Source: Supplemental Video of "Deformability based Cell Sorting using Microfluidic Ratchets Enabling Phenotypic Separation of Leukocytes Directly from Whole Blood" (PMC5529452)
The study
The authors run human donor blood through a silicone (PDMS) chip holding an array of funnel-shaped constrictions, 35 rows by 630 columns, and test how blood cells move through it according to size and deformability. Pore size falls stepwise from 8 µm in the bottom row to 2 µm at the top; rows are 50 µm apart. Blood enters at the bottom-left corner. A biased vertical oscillatory flow and a constant horizontal cross flow act together.

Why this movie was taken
It shows the device running. The text cites it for blood stained with Hoechst 33342, which labels DNA and so marks leukocytes (blue); red cells have no nucleus. Stained blood was washed and resuspended at about 45% hematocrit. The file opens on a black screen with a light flare, apparently a title sequence, and ends on a blue view. Which part of the chip each shot shows, its orientation, and whether unstained or bright-field shots are included are unsure. Many frames are repeats. Frame timing and scale are not given.

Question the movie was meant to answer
How do the stained cells move through the funnel array under the combined flows?

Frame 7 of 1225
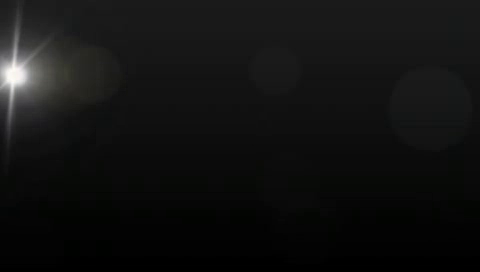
The system is human blood driven through a lattice of tapered constrictions that sorts cells by how readily they squeeze. Red cells are known to be discs about 8 µm across and 2 µm thick, with no nucleus, excess membrane and a flexible spectrin skeleton, so they can fold through very narrow gaps. Leukocytes are rounder and generally stiffer, with a cortical actin shell, more viscous cytoplasm and a nucleus that resists squeezing. Hoechst binds their DNA, so nuclear signal should pick them out among far more numerous unlabelled red cells.

A funnel is easier to pass along its taper than against it. Upward strokes should therefore push cells through pores, while downward strokes free stalled cells without fully returning them. As cross flow carries cells along, each should climb until the narrowing pores, 8 down to 2 µm, stop it. Leukocytes should probably stall at wider rows than red cells. The test is whether this holds at 45% hematocrit, where crowded cells collide and compete for pores.

No blood is in view yet: the flare and its pale discs belong to the title sequence, not to stained nuclei or cells, so this frame says nothing about flow or sorting.

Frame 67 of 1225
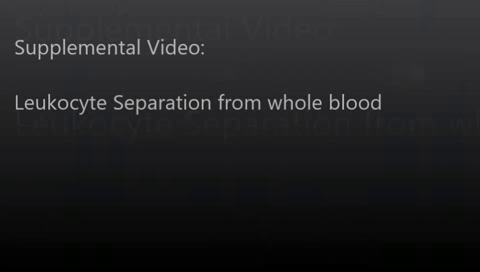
No cells have entered view yet; the title card names the task, leukocyte separation from whole blood, which states the aim and is not evidence that sorting occurs.

The task is demanding because healthy human blood is known to carry roughly 500 to 1,000 red cells per leukocyte, so even a small fraction of misdirected red cells would swamp the leukocytes. Leukocytes also vary: small lymphocytes are close to a red cell's diameter but nearly filled by a rounded nucleus, neutrophils have a lobed nucleus that is easier to thread through a gap, and monocytes are larger. They would therefore probably stop over a range of pore sizes rather than at one row. When blood appears, the useful evidence will be whether Hoechst-labelled nuclei follow a different path from the surrounding red cells.

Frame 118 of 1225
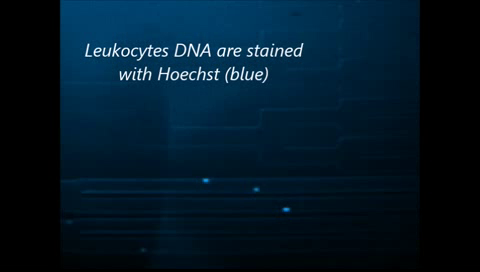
Blood is entering the chip as a dense suspension. In bright field, cells pack the parallel inlet channels nearly wall to wall, while the branching channels beside them, probably the feed for cross-flow buffer, hold only scattered cells that stay put. At this density, red cells must deform and jostle one another even before they reach a pore. The crowd is not simply running forward: in all four blood channels it slips back toward the inlet together, nearly stops, edges forward, and then moves too fast to follow. A shared turn like this probably comes from a changing driving pressure, not from local clogging.

Hoechst then picks out the leukocytes that bright field hides: in the same inlet region, three bright nuclei and about two fainter ones lie within the blood channels. The anucleate red cells around them give no signal. Such sparseness fits the known rarity of leukocytes, though it is not a count. Fainter nuclei may lie deeper, out of focus or behind hemoglobin-rich red cells, which absorb and scatter light.

Leukocytes and red cells still share the same channels, and no funnels are in view, so this is the unsorted starting mixture.

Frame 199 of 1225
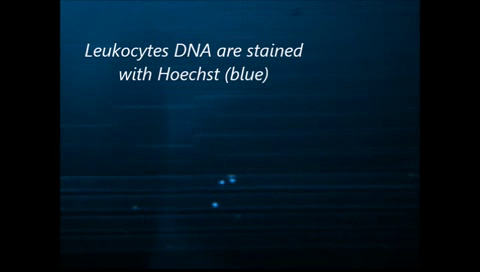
The inlet flow reverses and then surges, carrying leukocytes as passive cargo among the unlabelled red cells. The Hoechst-labelled nuclei in separate blood channels first advance about 60 µm, then slide back together by roughly 110 to 160 µm, pause, and shoot downstream as streaks that are replaced by others. The streaks are motion blur from faster flow, not nuclear stretching. Because all channels turn together, the ratchet's oscillating pressure probably reaches the sample inlet.

The flow then slows to about a third of that surge as the field pans downstream, so nuclei look compact and almost stationary partly because the view keeps pace with them. A close pair and a cell in mid-channel are still travelling. A fainter leukocyte beside the channel wall, and two beside a wall of the next channel, move at roughly 40 to 50% of the speed of their mid-channel neighbours. This fits laminar flow, slowest at the wall. In other silicone channels, leukocytes in blood are known to gather at the side walls (PMC2740820), which could help keep these there.

None leaves the blood channels, so the leukocytes are being delivered but not yet sorted.

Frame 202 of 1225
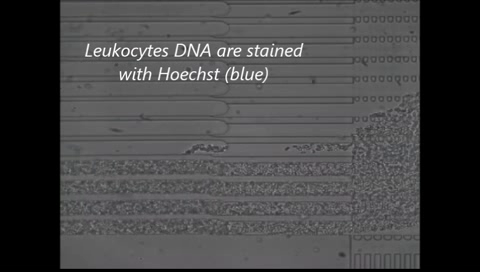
Blood is now leaving its inlet channels and entering the ratchet. In bright field, four packed streams merge into one dense suspension among the first funnel rows. Its upper edge climbs about two to three rows within roughly eight columns, and its lower edge lifts slightly off the bottom boundary. That slant fits cells being pushed upward through pores while cross flow carries them along, although one frame cannot show each stroke. The side channels open cell-free into the higher rows, supporting the idea that they feed buffer.

Cells are crossing these rows as a crowd. The lowest pores are the widest, near 8 µm, so red cells probably need little squeezing and leukocytes may pass too; separation is not expected yet. Bright field hides the nuclei, so the leukocytes' position is unknown. Clusters in the lowest buffer channel probably slipped back there during a flow reversal or start-up.

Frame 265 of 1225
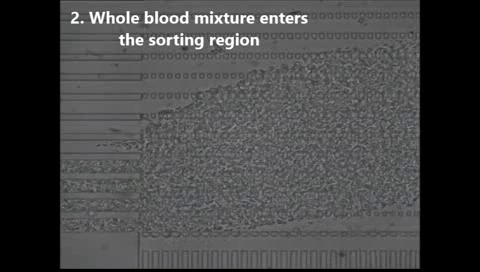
The blood is being swept back and forth as a crowd, with net invasion of the array. First the dense suspension nearly vanishes from the entrance, leaving small clusters several rows up and cells gathered in the lowest rows; the inlet lanes also thin near their mouths, so blood delivery probably falters or buffer pushes in. Blood then refills the entrance down to the bottom row. Finally, its upper edge slants upward by about four rows across the view while its lower edge lifts about one row downstream, as expected for an upward stroke combined with cross flow.

Some stranded clusters barely move through this, so they are probably stuck, not ratcheting. Cells also reappear at the mouth of the lowest buffer channel on refilling, supporting backflow there. The suspension still advances as one packed mass through wide pores, with leukocyte nuclei hidden, so deformability-based separation is not yet shown.

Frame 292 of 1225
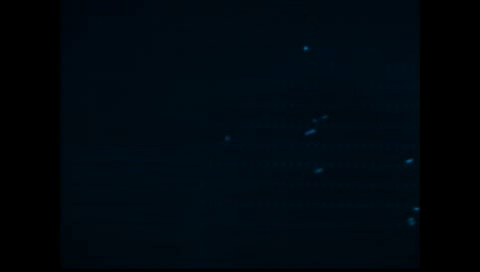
The leukocytes now show both halves of the ratchet cycle in the first funnel rows: they drop slightly, are swept downstream, and then climb through the pores along the slant the blood took earlier. With Hoechst revealing the nuclei that bright field hid, three in the lower rows first fall by about a third to half a row, as a downward stroke would make them, and the lowest cells then run downstream almost level. Soon most turn upward. One climbs nearly two rows over about seven columns, and a lower one gains over one row across roughly twice that distance. The blurred nuclei point along these paths, consistent with an upward stroke added to cross flow.

The cells do not all move together. One leukocyte stays in place in the middle rows through both phases while a spaced pair climbs past it, and another settles higher up for most of the interval. Because neighbours pass at the same height, and the downward stroke did not free it, the middle cell is probably firmly wedged or adhering rather than stopped by a size limit shared by all leukocytes.

Red cells give no signal here, so the leukocytes' mostly shared path with the blood suggests, but does not prove, that sorting has not begun.

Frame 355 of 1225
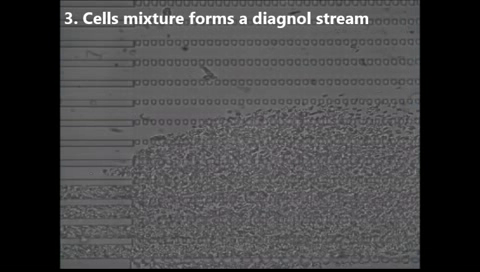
The leukocytes advance through the array by stop-and-go rather than gliding, and at the end of this stretch they are released together. As the view pans downstream, most nuclei slip back with it. Measured against that shared shift, several hold their places along common levels about one row spacing or a few apart, while others gain ground downstream and climb part of a row or more. This fits cells pressed under pore rows during an upward stroke, with some squeezing through sooner; size, nuclear shape and stiffness probably set who waits.

Then most of the waiting cells drop by up to half a row and begin to move downstream, as a downward stroke backing them out of funnels would cause. A few keep their places on the chip, so adhesion or firm lodging remains possible for those.

In the entrance region, bright field then shows four packed lanes feeding the array. The mixture's upper edge rises two to three rows over about 25 columns and frays into loose single cells before levelling off. Crowded red cells thus climb as cross flow carries them, but blood still reaches the bottom row. The caption's "diagonal stream" of mixed cells shows only as a slanting upper front here, with leukocytes hidden and separation still undemonstrated.

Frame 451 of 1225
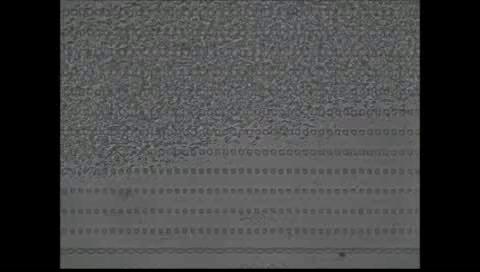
The blood now forms a true diagonal stream: crowded cells are climbing off the lowest rows as cross flow carries them downstream. As the view moves away from the inlet, a second slanting edge opens beneath the suspension, rising about three to four rows across the view and leaving several funnel rows below almost cell-free. This amends my earlier reading of only a slanting upper front. The band is about six to eight rows deep where both edges show.

The lower edge does not rise steadily. After lifting, it falls by about two rows with loose cells trailing below, and the band's upper edge sinks back into view at the same time; then the lower edge climbs again. The view was moving downstream, where the edge should lie higher, so panning cannot explain the fall. The whole stream was probably pushed down and up by one oscillating stroke.

Few cells remain in the cleared rows, so most leukocytes probably passed these wide pores too. With nuclei hidden, that is inference. The slant fits ratcheting, but net upward flow could carry cells the same way; separation by deformability is still not shown.

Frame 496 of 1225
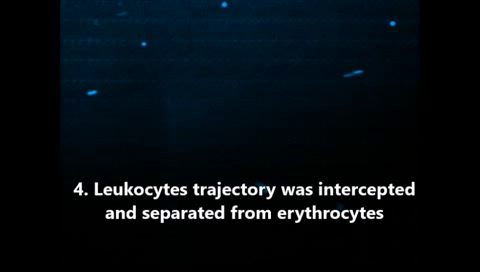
The leukocytes are climbing the funnel array in discrete steps. Hoechst-labelled nuclei first sweep downstream together, about six columns between successive views and rising only slightly, then stop almost at once just beneath pore rows one row spacing apart. This shared arrest is what an upward stroke pressing cells into funnels should look like, and it strengthens the earlier stop-and-go reading. Several cells then creep a few micrometres into the constriction, slip through, and reappear one row higher and several columns downstream. The slow entry and sudden exit suggest that deforming the cell and its nucleus into the pore is the limiting step.

Progress is uneven. A close pair rises about three and a half rows over roughly 30 columns, while another leukocyte stays at one pore row for most of the interval as neighbours come and go. A cell upstream passes that same row, so the difference lies in the cells or in individual pores, not in the row alone. A larger or stiffer nucleus, or adhesion, could explain it.

The caption says leukocytes are intercepted and separated from erythrocytes. Interception should make many stop climbing and drift along a shared row, but most tracked cells still rise. With red cells unseen, separation remains undemonstrated here.

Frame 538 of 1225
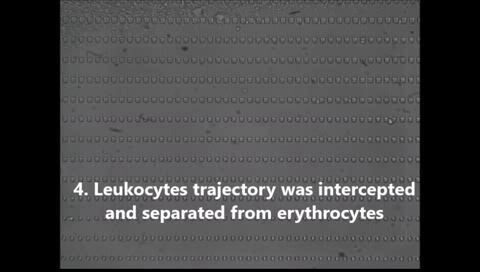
The leukocytes now show the ratchet's release step. Several rest just below pores in different rows while one climbs about one row over six columns and a pair climbs nearly as far. The resting cells then leave: one edges upward first, while two others drop by about a third of a row as they move at least three columns downstream, even after allowing for the view's shift. This fits a downward stroke backing them out of funnels so cross flow can carry them on. Their release makes firm adhesion unlikely for these cells, but they paused at different rows, so no shared cutoff appears.

Bright field then shows the dense, mostly red-cell stream confined to the upstream top rows, with only scattered cells below. The nuclei just seen would lie largely beneath that edge if the two views match, the first hint of leukocytes lagging behind red cells. The views are not simultaneous and may not be the same site, so separation remains suggestive.

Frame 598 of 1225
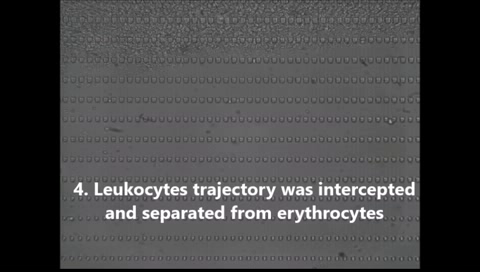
The red cell stream pushes down over these rows and then slowly lifts, showing that its lower boundary moves and is not a fixed size cutoff. With the chip stationary, crowded cells spread steadily downward until they reach about three and a half rows deeper than before, linger there, then draw back by only one to one and a half rows. Their lower edge slopes upward downstream throughout, and the upstream side withdraws farthest, as expected for cells climbing while cross flow carries them away. A brisk downward stroke followed by a slower upward one could produce this, but so could a pulse of blood delivery.

This weakens my earlier hint that leukocytes lagged below the red cells: red cells can enter those rows at other moments, so non-simultaneous views cannot establish separation.

A compact bright cell stays at one pore several rows down before, during and after the flood. It could be a leukocyte, but a downward stroke should have backed out a cell held only by pore size, so it may be firmly wedged or adhering. Without Hoechst signal its identity is a guess, and one stalled cell does not establish interception.

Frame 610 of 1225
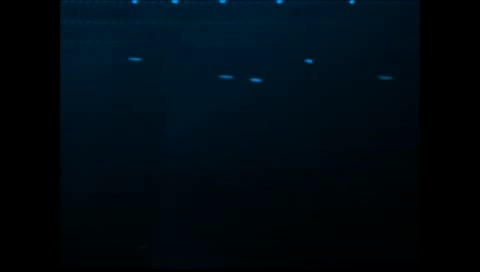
The leukocytes are being swept downstream along the array without climbing, probably on a return stroke. Three Hoechst-labelled nuclei drop by about a third of a row while crossing roughly 13 columns. They end close to the row beneath them, where the funnels' narrow ends should resist return. Their almost horizontal streaks are motion blur, not nuclear stretching.

Contact with the funnels probably slows some cells. Two leukocytes start half a row apart at nearly the same column; the upper stays level with a pore row, its nucleus compact, and advances only about half as far as the lower one in the open gap. It is delayed, not lodged.

Five nuclei also come into view along one higher row, the clearest shared level so far. That could be interception by small pores, but a downward stroke would also gather cells along a row. Proof would need them to stay there through an upward stroke while red cells, unseen here, pass beyond.

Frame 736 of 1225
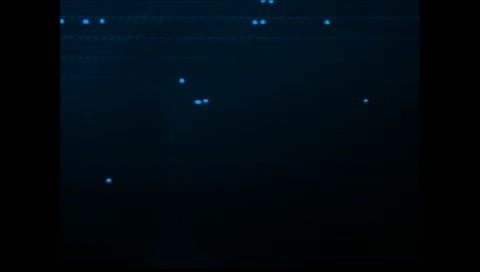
The leukocytes now go through what looks like a full ratchet cycle: held, released, carried downstream and held again. During a long hold, probably the upward stroke, four Hoechst-labelled nuclei press just beneath two neighbouring rows, while a cell higher up, where pores should be narrower, creeps into its pore and climbs about a row. Much later one of the four also slips through, only to be stopped by the next row, as if slow squeezing had finally let it pass.

A further shared row comes into view with six compact nuclei. All then leave together: against the funnel rows they drop by more than half a row, nearly to the funnels beneath, and stream at least a dozen columns downstream before rising gently and settling. Six nuclei again line what appears to be the same row. Travel without net climb is what cells at a limiting row should show, as described for red cells in a related ratchet (PMC9176030). Not every cell could be followed, so some may be newcomers.

The cutoff is not uniform: two leukocytes sit one row higher and others three to eight rows lower, fitting their known diversity, though adhesion or blocked pores remain possible. Red cells are unseen, so separation remains unproven.

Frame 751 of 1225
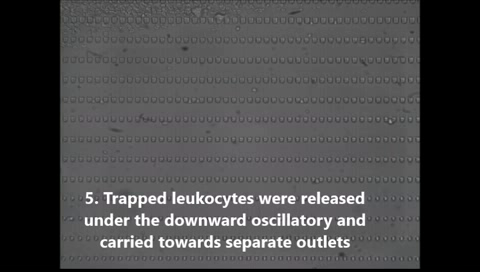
Leukocytes are still held at pore rows, and no release takes place in this interval although the caption announces one. With the chip stationary, six Hoechst-labelled nuclei stay fixed along one row, as do four in lower rows and one farther down. A seventh leukocyte arrives from upstream just beneath the six, moves about two columns and rises into line with them, its streak shrinking to a compact nucleus as it stops. Meanwhile, the pair one row higher disappears upward, first one cell and then the other, probably through its pores. Cells holding while neighbours climb is stronger evidence of interception than before, though adhesion or blocked pores remain possible.

Bright field then shows crowded, mostly red cells in the upstream top rows, their lower edge sloping upward downstream, with only scattered cells below. If the site is the same, the lower leukocytes lie clear of this stream, but the upstream ones in the shared row overlap it. The views are not simultaneous, so separation is at best partial here.

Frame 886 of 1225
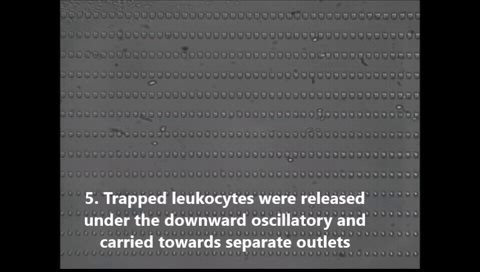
The red cell stream is driven down and up once more, and its retreating edge clears these rows as the array continues downstream. This is the field that flooded before, with the same compact cell still at the same pore, and crowded cells again descend by about two and a half to three rows. As the view then moves some 45 columns downstream, the crowd disappears upward, briefly re-enters the top upstream rows, and is nearly gone again. A near-repeat of the same descent supports oscillatory strokes over a single pulse of blood delivery, and the slanting edge fits cross flow carrying climbing cells.

Several compact, bright cells do not follow. They keep the same spacing and rows as the view moves, so their apparent upstream shift is camera travel. Some sit at or just under pore rows and others lie in the open gaps, where a size limit cannot explain their arrest. None moves when the crowd re-enters from above, although loose cells pass among them, so a downward stroke does not free them as it freed leukocytes earlier. They are probably adherent cells, clumps or debris; some may be leukocytes, but Hoechst is not shown. The captioned release of leukocytes toward an outlet is not visible here.

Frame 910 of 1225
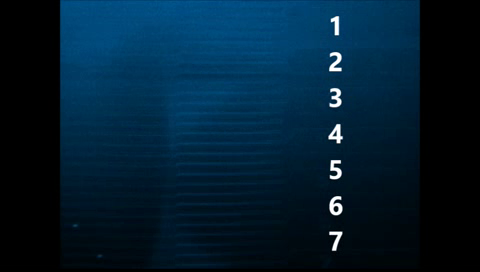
Leukocytes are now at what is probably the outlet end of the array, still upstream of the exits. Two Hoechst-labelled nuclei lie a few rows apart in the lower part of the array, roughly level with the labels 6 and 7, which probably number the outlets. If the chip's orientation is unchanged, these are wider-pore rows, where larger or stiffer leukocytes would be expected to stay while cross flow carries them along. Their slight elongation along the rows fits that flow, but one frame shows neither movement nor exit. The diffuse glow over the upper outlets is not cells and could hide faint nuclei there.

Just before this, bright field showed the scattered bright cells and clumps keeping the same positions, with the chip stationary, including some in open gaps. This supports adhesion or debris over size-limited trapping and shows no release. With red cells unseen at the outlets, the leukocytes' purity remains untested.

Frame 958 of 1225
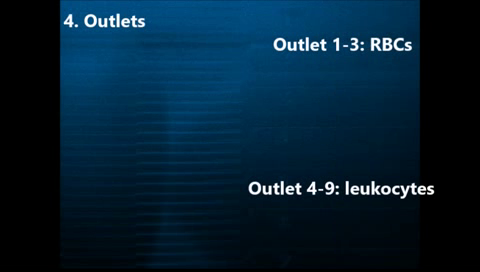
The leukocytes at this end of the array are held still while the fluid above them shifts upward. As the view moves downstream, the two Hoechst-labelled nuclei leave it on the upstream side one after the other, but they keep nearly the same distance from the parallel channels ahead and stay in their rows, so their apparent backward drift is camera travel. This corrects my suggestion that their elongation reflected transport along the rows. Meanwhile a dark boundary across the upper channels climbs by about three lanes, although the channel walls do not move vertically. It is probably the lower edge of the red cell stream, darkened by hemoglobin, lifted by an upward stroke. Leukocytes pressed under pores would be expected to wait during just this phase, though sticking remains possible.

No labelled nucleus enters an outlet. The caption assigns outlets 1–3 to red cells and 4–9 to leukocytes, which supports the numbers being outlets and fits deformable red cells reaching the narrow-pore rows while leukocytes stay lower. The boundary's place above the leukocytes agrees with that, but red cells carry no Hoechst signal and are not identified, so an absence of leukocytes from the upper outlets cannot yet be claimed.

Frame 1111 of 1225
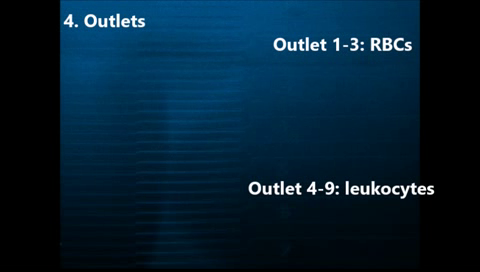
Leukocytes are now leaving the array in bursts timed to the downward strokes. The dark boundary above them, probably the red cell stream's edge, falls by about three lanes in roughly 30 frames, then rises for about 60, and falls again. Each fall brings a group of Hoechst-labelled nuclei into the parallel outlet channels: six or seven the first time, at least ten the second. During the rise only one is clearly seen. This fits cells held under pores on the upward stroke and freed for cross flow on the downward one; a related ratchet also uses longer upward than downward strokes (PMC9176030). This updates my last note, where no nucleus entered an outlet.

Several cells can be followed. One bright nucleus travels from the array's end through a narrow channel, where it slows to about half speed, and on past the exit, so flow is downstream. Their streaks are motion blur.

The leukocytes use about a dozen lanes, fitting the varied stopping points upstream. All seen exits lie below the boundary. Nuclei as bright as these should show through the upper glow, but faint ones would not, and red cells carry no signal, so these views support leukocyte delivery without proving purity.

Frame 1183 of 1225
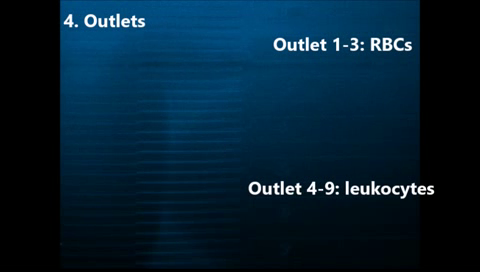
Leukocytes leave the array in a third burst, again as the dark boundary above them falls. While the boundary rises the outlets stay empty; once it turns and drops by about three lanes, seven or eight Hoechst-labelled nuclei cross in well-separated lanes, and then the outlets empty again. The repeat, with about 90 frames from burst to burst, makes the driving stroke a better explanation than patchy supply, though supply still sets how many cells each burst holds.

Several cells can be followed downstream. In one upper lane two leukocytes travel close together; the first leaves the channel and speeds away, while the second follows more slowly and drifts on as the stroke ends. Such differences probably reflect when each cell was freed and where it lies across its channel.

The uppermost leukocyte travels one to two lanes above these two. On leaving the channels it turns slightly upward, while they turn downward, so the flow probably divides between two outlets there. Since the boundary between outlets 3 and 4 is not marked, it could have gone either to the first leukocyte outlet or to the last red cell one. With red cells still unlabelled, recovery of leukocytes is supported but their purity is not.

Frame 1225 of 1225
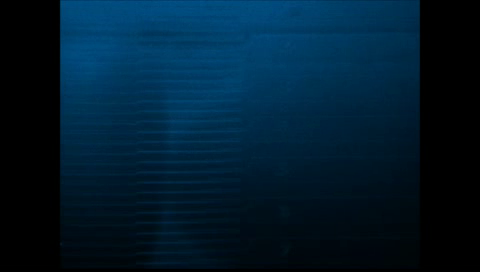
A lone leukocyte leaves the array outside a burst: its Hoechst-labelled nucleus reaches the array's end, passes through the narrow channels and exits as a streak, keeping essentially to one lane. It slows within the channels and looks compact midway, then speeds up sharply once past them, like the cells before it. No other nucleus follows, so it is probably a late straggler from the last release, or one freed at a different moment by its own pore.

While it crosses, the dark boundary in the upper channels turns and climbs by about three lanes although the channel walls stay fixed, so a fluid boundary is moving and a new upward stroke has probably begun. The empty outlets during this climb repeat the earlier pattern. The boundary is probably the edge of the red cell stream, darkened by hemoglobin, though a difference between buffers could look similar. The leukocyte exited about five lanes below where that edge began, which fits separation if the shadow is red cells. Without red cells identified, the movie supports leukocyte transport but leaves purity unproven.

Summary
Human blood is driven through tapered pores by an oscillating flow while cross flow carries it downstream. Flexible, anucleate red cells should climb into narrower rows, while leukocytes, with stiffer bodies and nuclei, should stall, back out and drift along. Times are frame numbers because no clock is given. Packed blood with sparse Hoechst-labelled leukocytes filled the inlet, where flow reversed and then surged in all channels together (91–175). The blood then entered the array and slanted upward (202–265). Leukocytes dropped, swept downstream and climbed along a similar slant (268–292), then advanced by stop-and-go, with shared release (343–352), shared arrest and slow squeezing through pores (466–496). The crowded, mostly red cell stream lifted off the lowest rows but was pushed down about two rows and up again (409–451), and later flooded the same field twice (538–598, 751–775). Leukocytes lined one row, dropped by more than half a row, streamed downstream and lined up again (661–736), joined by a newcomer (742–745). At the outlets, a dark boundary, probably the red cell stream's edge, rose and fell by about three lanes roughly every 90 frames, and leukocytes left in a burst on each fall (964–988, 1057–1081, 1144–1177), with stragglers between (1024–1030, 1189–1207).

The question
The movie answers this largely for leukocytes and only partly for separation. Stained leukocytes move in steps: on upward strokes they press beneath pore rows, some squeezing through and climbing; on downward strokes they back out and cross flow carries them on. Phases can be told apart in the array (268–292, 466–535, 622–718) and at the outlets, where bursts coincide with falls of the boundary. No cell is followed from inlet to outlet. Interception at a pore-size limit is supported by travel along a shared row without net climb (661–736), but stopping rows vary, and blockage or adhesion remains possible for some. Separation from red cells is suggested: every leukocyte seen leaving lay below the boundary, and nuclei as bright as those should have shown through the glow above it. It is not shown, because red cells are never identified at the outlets, faint nuclei could be missed, and the uppermost leukocytes turned toward the outlet nearest the boundary.

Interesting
1. Leukocytes stall at different rows, and some hold while neighbours pass (292, 466–523, 751). Several creep into a pore before slipping through (466–490, 640–682). This could reflect differences in subtype, nuclear shape or stiffness. I am confident of the variation, but not its cause. Antibody labelling of subtypes with high-speed tracking of pore entry, plus actin disruption by latrunculin, would test it.

2. In the inlet, three leukocytes beside walls in two channels moved at about 40 to 50% of the speed of mid-channel neighbours (181–199). Slow flow at the wall explains the lag; red cells may also have pushed them outward, as leukocytes are known to collect at side walls of silicone channels (PMC2740820). Confidence in such margination is low from three cells. Mapping leukocyte positions across channels at several hematocrits would test it.

3. Compact bright cells or clumps stayed put, some in open gaps, while loose cells passed and the crowd was driven down again (835–907). Pore size cannot hold those in gaps, and a downward stroke should free the rest. They may be adherent leukocytes, platelet clumps or debris. I am fairly sure of the arrest, not the identity. Simultaneous Hoechst, CD45 and CD41 imaging, with integrin blocking or a non-stick coating, would test this.

